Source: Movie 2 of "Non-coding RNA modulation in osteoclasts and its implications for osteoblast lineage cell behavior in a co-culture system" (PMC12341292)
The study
The authors transfect mature human primary osteoclasts with siRNA against the long non-coding RNA DLEU1, a miR-16 mimic, or the matching controls, then culture them with untransfected human osteoblast-lineage cells on bovine cortical bone slices, without serum or added RANKL, to study how the cells affect each other.

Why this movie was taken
It is part of the basic description of the co-culture. Bone was pre-stained with rhodamine, osteoclast medium contained SiR-actin (F-actin), and osteoblast-lineage cells were labelled with Vybrant DiO. Red is probably the bone stain; which labels appear as white and cyan is not stated. In the analysis, areas black in the rhodamine channel were scored as resorption cavities. Single panel; blue arrows were added by the authors and are not explained. Confocal, 10x objective, about 31.4 min per recorded frame, recordings of 3 days; the span of this clip, the scale and the transfection condition are not given.

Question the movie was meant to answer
What do the cells and the labelled bone surface do over time in this co-culture, particularly at the arrows?

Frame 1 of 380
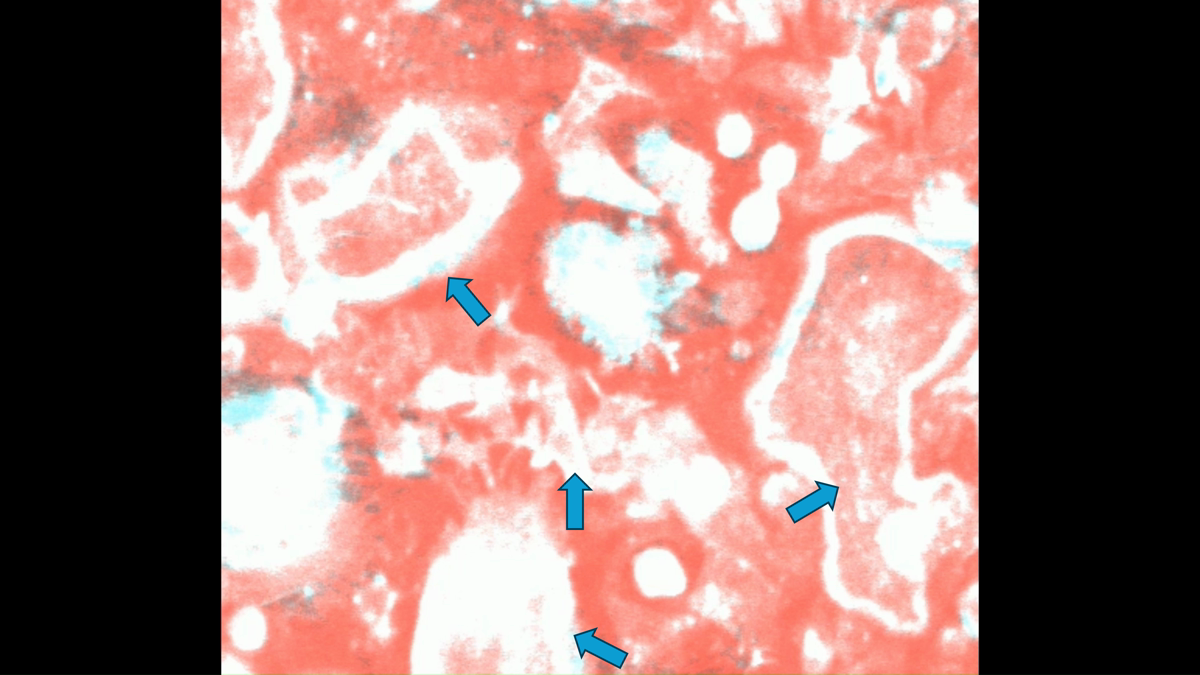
Mature human osteoclasts and osteoblast-lineage cells share a slice of dead cortical bone. A resorbing osteoclast clamps onto bone with a ring or belt of densely packed F-actin, the sealing zone. Into the space it encloses, the cell secretes acid and cathepsin K, dissolving mineral and digesting collagen, and with them the rhodamine-stained surface. In other work, osteoclasts either dig round pits in one spot or move while resorbing and leave long trenches [PMC5482982]; osteoblast-lineage cells can influence both. The study alters DLEU1 or miR-16 in the osteoclasts alone, so changes in their neighbours would reflect communication between the cells.

At the start, several large osteoclasts appear already polarised. Thick, continuous bands, probably SiR-actin, enclose broad areas at the upper-left and right arrows, where bone stain is still present, so a ring alone does not prove excavation. The lowest arrow marks a broad, densely labelled cell, and the central one a group of ragged cells, below a compact cell with a jagged edge. Small patches of bone are duller, some beside or beneath compact cells, so resorption may have begun or the stain may be uneven. All cell signal behaves as one label, so DiO is probably not displayed. SiR-actin also stains osteoblast-lineage cells weakly in this kind of co-culture [PMC12266958], so lineage rests on shape and behaviour alone.

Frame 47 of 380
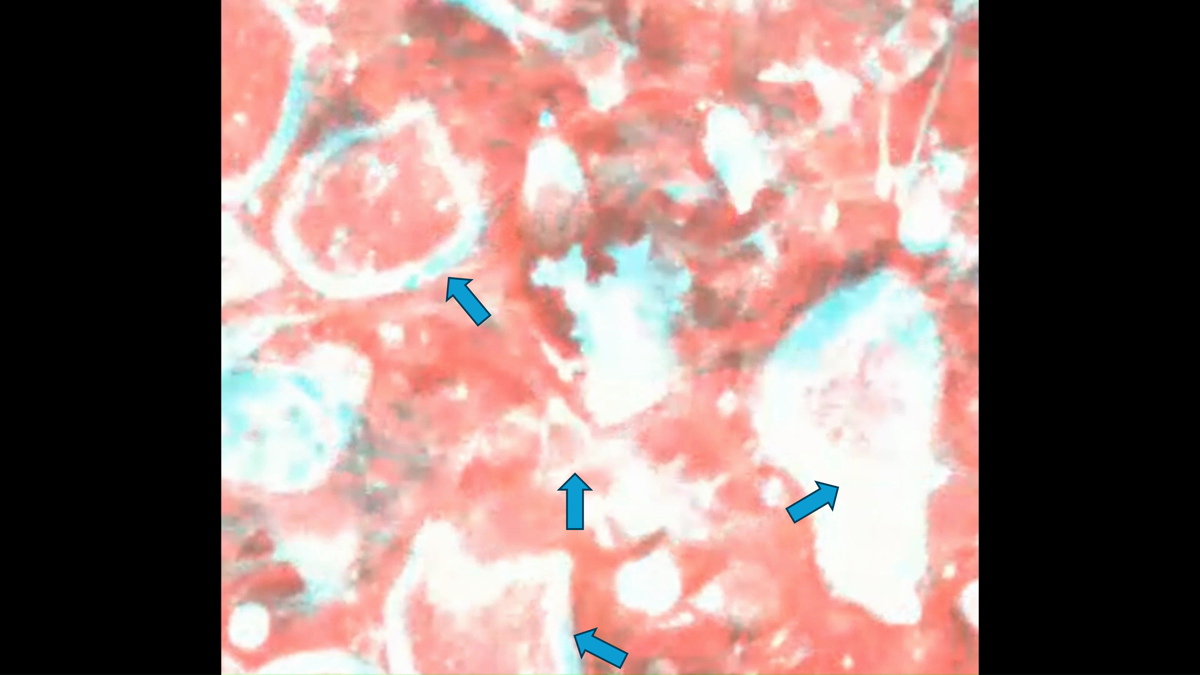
The osteoclasts are remodelling their actin at different phases of activity. The right-arrow cell pulls its upper end inward and loses its thin continuous belt, becoming compact and densely labelled; contraction or a change of attachment is likely. The lowest-arrow cell does the reverse: its broad actin sheet clears centrally and leaves a thick peripheral band, consistent with assembly of a sealing zone. At the upper-left arrow the angular ring becomes rounder and smaller, yet most of the bone inside keeps its stain.

The jagged central cell, probably an osteoclast, extends toward the central arrow late in the interval, with a smooth leading side and a ragged trailing side, and uncovers duller bone behind it. This would be expected if it resorbs while moving. However, the stain loss is only partial, its lower border was already traceable at the start as a curved band running on toward the right-arrow cell, and label-poor bone at the top of the field dulls as well. Uneven staining or the layered structure of cortical bone may therefore explain part of it. The cell label also stands alone along the right-arrow cell's upper margin and parts of the upper-left ring, suggesting that erosion starts at these edges, although the brightest label may hide it elsewhere.

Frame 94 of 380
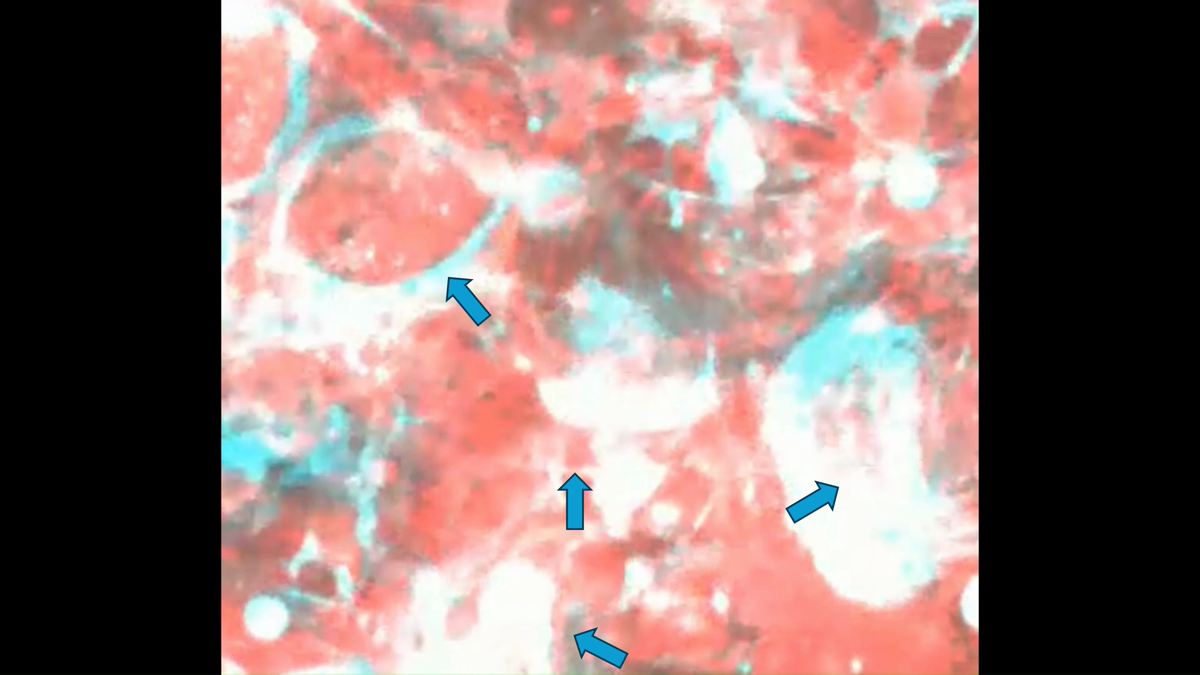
The central osteoclast migrates while its rear stays stuck to bone. It advances toward the central arrow and its rear draws out into branched tethers. Later these give way within a short period, leaving thin, cell-labelled strands over duller bone. Its front then broadens into a dense crescent, the actin shape described in trench-forming osteoclasts, where erosion and migration proceed together [PMC5482982]. Yet the bone around the crescent stays fully stained, and the dull area behind ends at a smooth arc that the front has already crossed. That area is only partly depleted and dulls in step with uncovered bone at the top of the field, so migration is clear but trench digging is not proven.

The right-arrow cell also withdraws its upper margin and uncovers duller bone, but its lower end rounds up without advancing, so this is retraction more than travel. The lowest-arrow cell soon loses its peripheral band, fills with label and pulls back from its arrow; the dull patch exposed there suggests local erosion. The speckled cell near the left edge breaks into fragments over bone that has lost more of its stain than elsewhere, through detachment or possibly death.

The upper-left ring becomes a smooth oval, yet its enclosed bone remains stained: any erosion there is still confined to the rim.

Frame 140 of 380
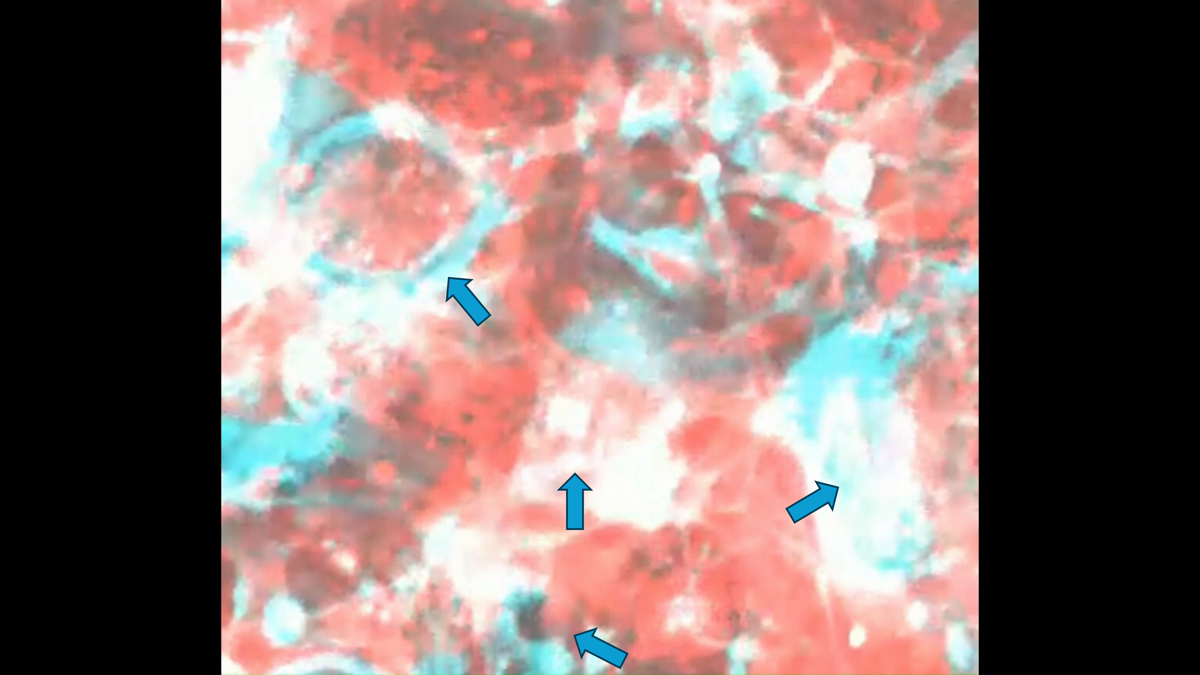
The central osteoclast stops advancing. Its dense crescent breaks up early, and the cell becomes an irregular sheet that thins and clears in patches by the end, consistent with loss of adhesion or of the sealing zone. The bone around its last position stays fully stained, so no cavity forms there. Behind it, a smaller cell occupies the rounded dull area, briefly curls around a spot bright with bone stain, then stretches into a thin V. The spot shifts with the cell, so it is probably inside or on the cell, perhaps ingested stained material, and not bone. The cell could be of the osteoblast lineage or a small osteoclast.

Erosion continues elsewhere. Beneath the right-arrow cell, more of the cell label now lies over depleted bone, including near its lower end, suggesting spreading excavation. The lowest-arrow cell withdraws quickly, and a strongly depleted spot, first under a small cap of label, opens within its former footprint and enlarges. This is the clearest cavity so far, and the cell must have dug it while its dense label covered the site.

The upper-left ring narrows late, and its interior becomes patchier and duller, perhaps the first inward erosion, though cell label also spreads there. At the left edge, the neighbouring ring closes over its stained centre.

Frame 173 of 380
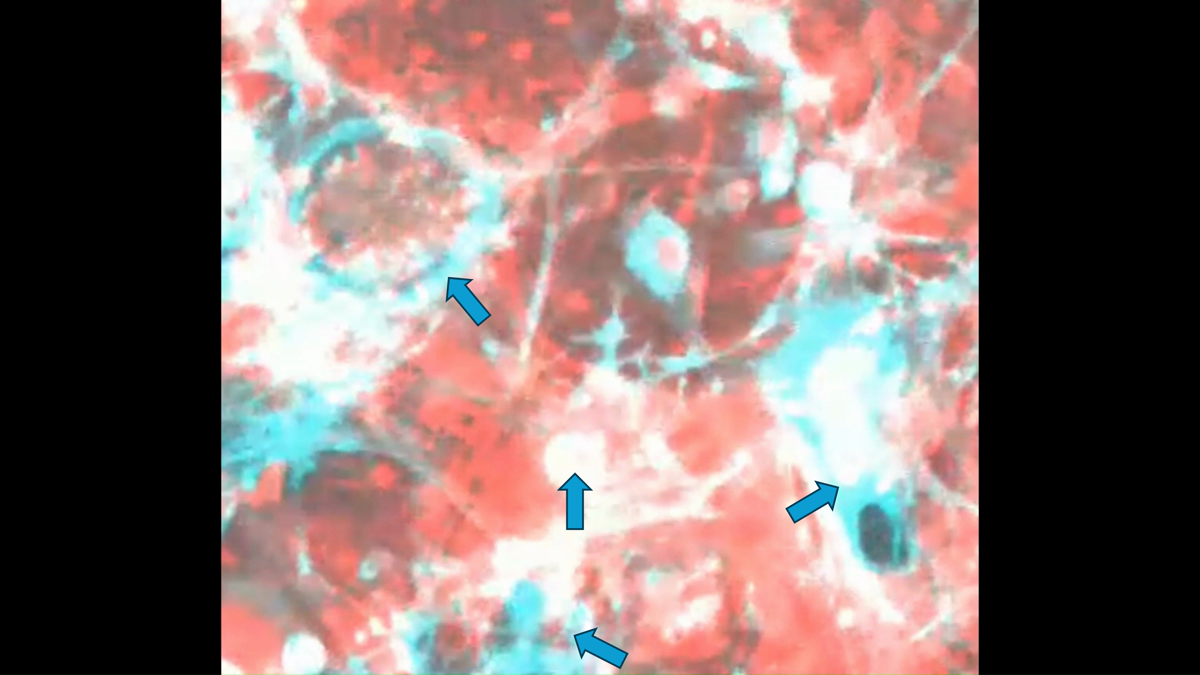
The right-arrow osteoclast has opened a pit at its lower end. Cell label there first stands alone over depleted bone, then the spot darkens as the densely labelled body shortens away, leaving a dark oval still rimmed by the cell. The strongly depleted area roughly doubles during the later part of the interval. This supports the earlier inference of excavation beneath it: the cell probably digs in place and exposes the result by retracting.

The central osteoclast's thin sheet lingers, then shrinks to ragged, branched remnants and a strand along the edge of the rounded dull area, consistent with detachment or departure. The bone it leaves is only partly dulled, like uncovered bone elsewhere, so erosion beneath the sheet is not shown. The small V-shaped cell stays there and compacts into a polygon; its stain-bearing centre persists through these shape changes, as expected for cell contents rather than bone.

The upper-left ring's interior dulls further and its inner edge becomes scalloped with dark spots. This fits inward erosion, although general fading of the stain could add to it.

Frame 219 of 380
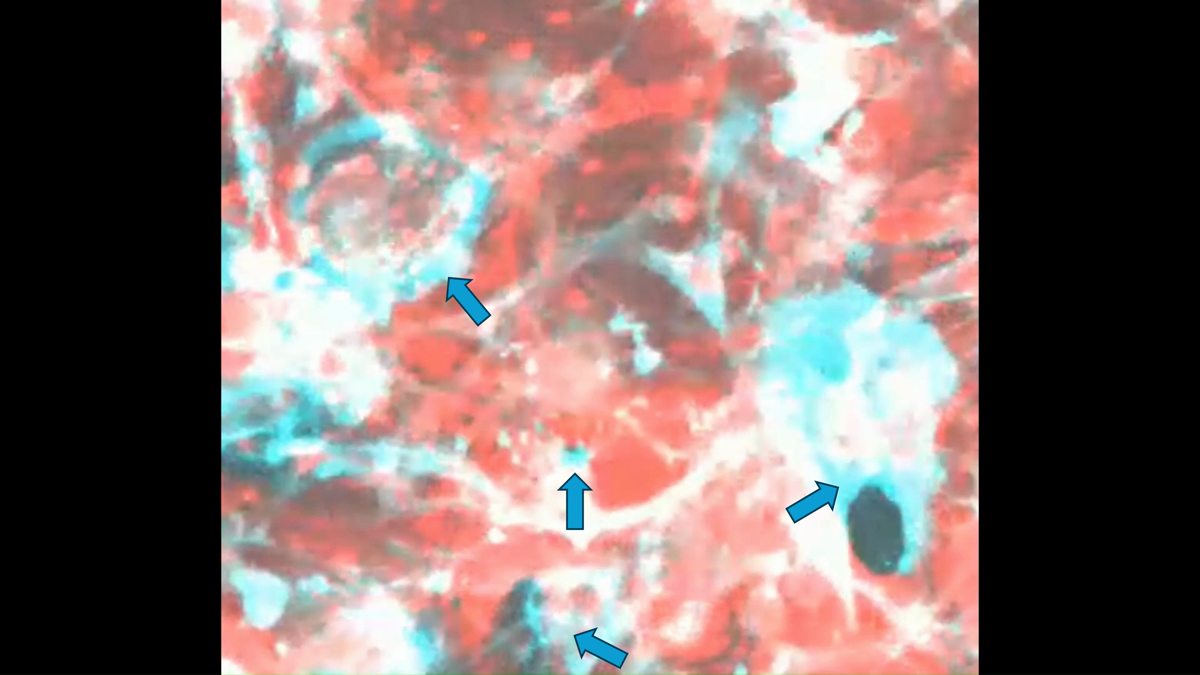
The right-arrow osteoclast enlarges its pit, then spreads again. The hollow first lengthens toward the cell body and darkens, and its strongly depleted area grows by about a quarter. Late on, the narrow body broadens into a large sheet and the pit becomes a wider, shorter oval, its upper end probably covered again by the cell. So the cell stays at its site and alternates contraction with spreading, supporting digging in place.

In the rounded dull area, the central osteoclast's remnants collapse into small fragments and its strands withdraw. The small resident cell stretches, then turns triangular and shifts sideways; its stain-bearing centre travels with it, so that centre belongs to the cell or its contents. Other thin cells reach across, and stain seems to return along the lower margin, probably from overlying cells or debris, since removed bone cannot reappear.

The rounded body at the central arrow vanishes abruptly. Bone there had carried full stain when only thinly covered earlier; now a tiny spot loses stain progressively beneath a small remnant of cell label, so a small new pit is forming, not an old canal being uncovered. The upper-left ring is briefly crossed by parallel fibres, perhaps a passing cell, while much of its enclosed bone stays stained.

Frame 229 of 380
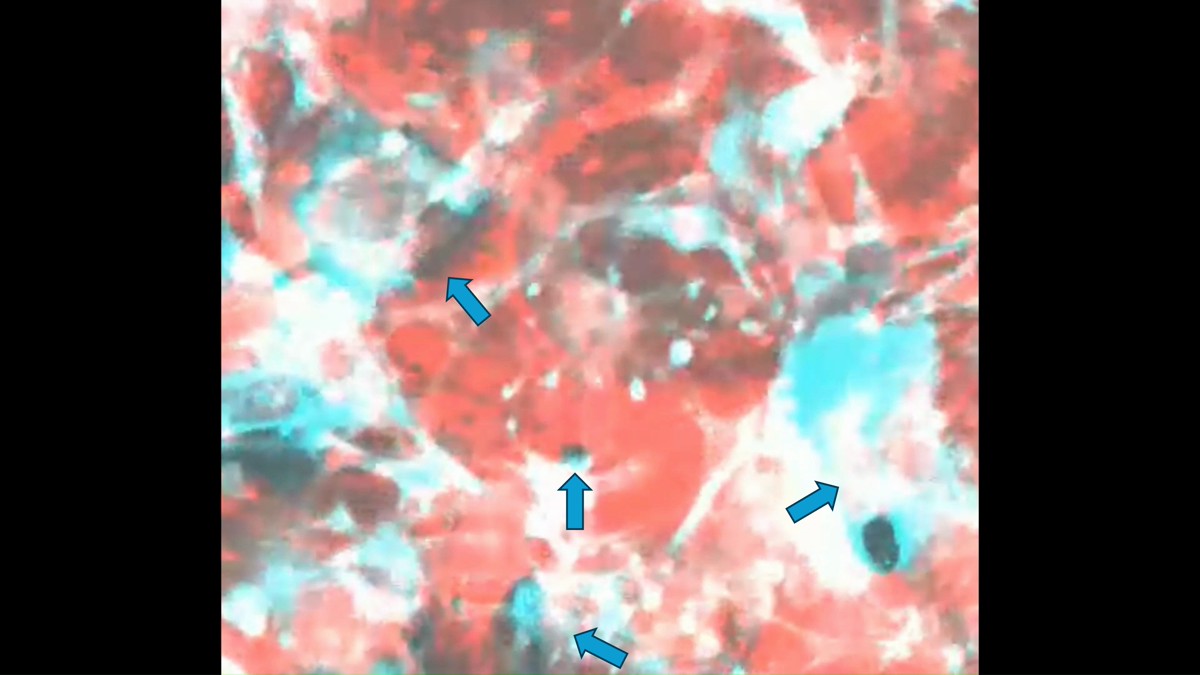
The upper-left osteoclast releases part of its ring and exposes real excavation. Its arrow-side actin band first shifts inward slightly, then that margin is abruptly lost, uncovering a dark, stain-depleted patch beside the arrow. Erosion therefore did occur beneath this rim, with the band probably masking it until the cell withdrew. The remaining ring is smaller, with cell label spread over its interior, so inward erosion there stays unresolved. This fits dismantling of the sealing zone as the cell retracts or relocates.

The right-arrow osteoclast narrows again and concentrates label in its upper body. Beneath that body the label now stands over bone with little stain, so a second eroded area is emerging, while the first pit looks much smaller. Removed bone cannot refill in this time, so cells have probably spread over the cavity's margins.

In the rounded dull area, the small resident cell changes from a triangle to a stretched form with long processes along the margin, and its pale centre moves with it, resembling migration. Fragments of the central osteoclast round up and scatter. The tiny spot at the central arrow darkens further. Below, the long curved cell process breaks or withdraws, leaving stained bone, so its passage caused no visible erosion.

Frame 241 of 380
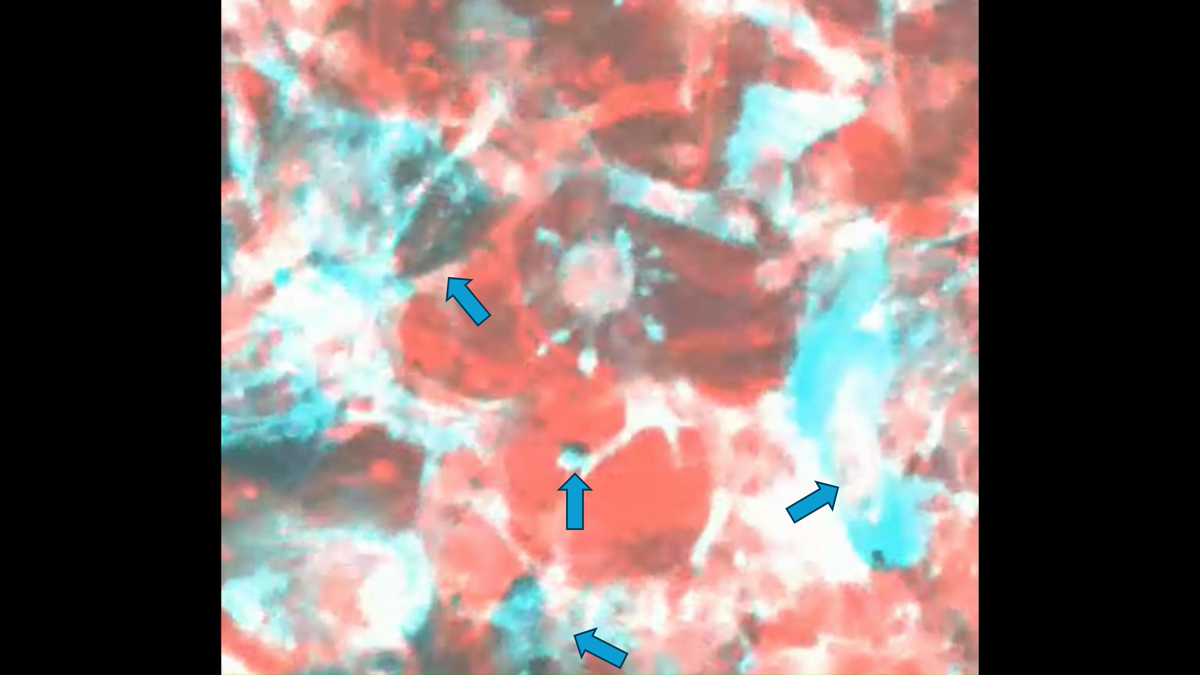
The upper-left osteoclast dismantles its remaining ring, mostly in one abrupt step. Its actin collapses into a thin, mottled sheet, and the depleted patch beside the arrow roughly doubles. Cell label over the former interior now carries less bone stain, favouring inward erosion. Meanwhile a cell near the lower-left margin gathers label into a thick band around stained bone, probably a new sealing zone, below a cavity that is now more broadly exposed.

The right-arrow osteoclast keeps narrowing its upper body while its lower part spreads over the pit, leaving only a small dark opening. Bone stain is still missing beneath that label, so the pit is covered and not refilled.

In the rounded dull area, a pale body becomes distinctly round, with short radial projections and separated beads, as expected if a spread cell retracts and leaves adhesions behind; blebbing or death is possible. It also carries bone-stain signal, like the core of the small resident cell, which straightens along the upper margin. At the central arrow the tiny pit goes on losing stain beside a small spot of label. Next to it, a branched cell shifts away and leaves stained bone, behaving more like an osteoblast-lineage cell than a resorbing osteoclast.

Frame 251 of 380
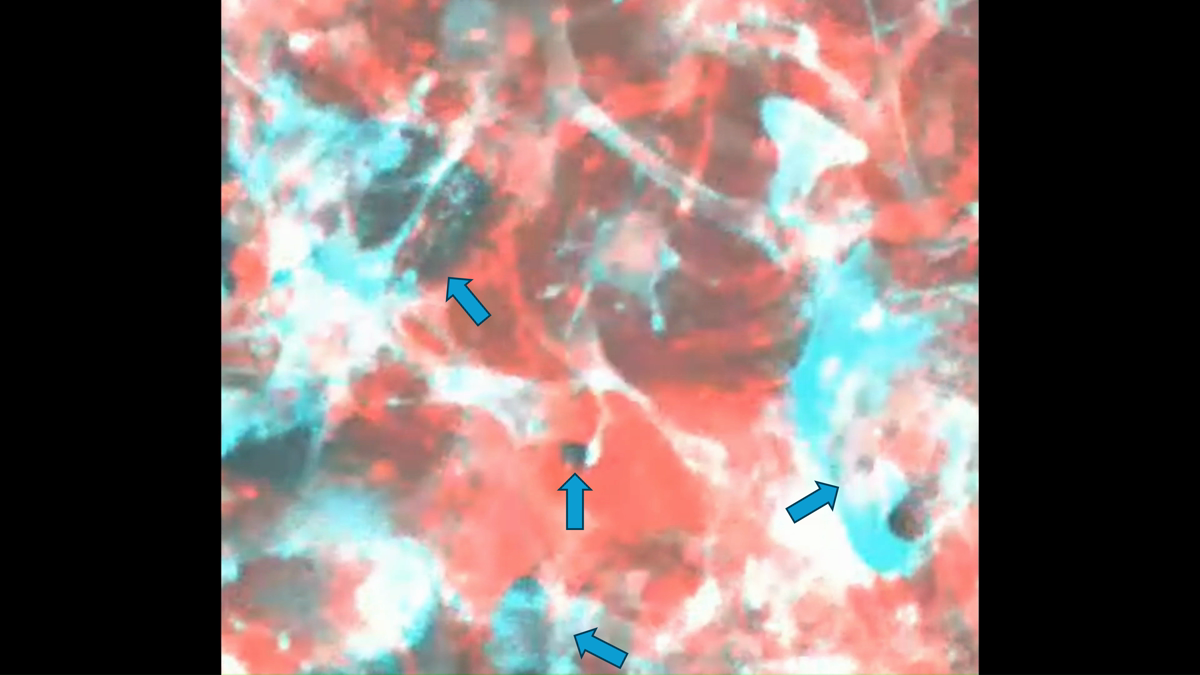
The upper-left osteoclast keeps withdrawing from its old site and uncovers a second stain-depleted patch, separated from the first by a thin cell process. The depleted area nearly doubles again. The new patch lies within the former ring, so it strengthens the case for erosion inside as well as beneath the rim.

The right-arrow osteoclast briefly covers its pit, then reopens it as a larger dark hole, with its lower part curved around the margin as a crescent and its upper body broader. The pit had therefore been masked, not filled; whether it also deepened cannot be told.

Near the lower-left margin, the thick actin band persists on one side but is lost on the other, beside newly dulled bone, consistent with the sealing zone becoming asymmetric, perhaps as the cell starts to travel.

In the rounded dull area, the round body becomes irregular and sends out processes again, which argues against death. Beside the central arrow, the branched cell rearranges long processes over bone that stays stained, again resembling an osteoblast-lineage cell.

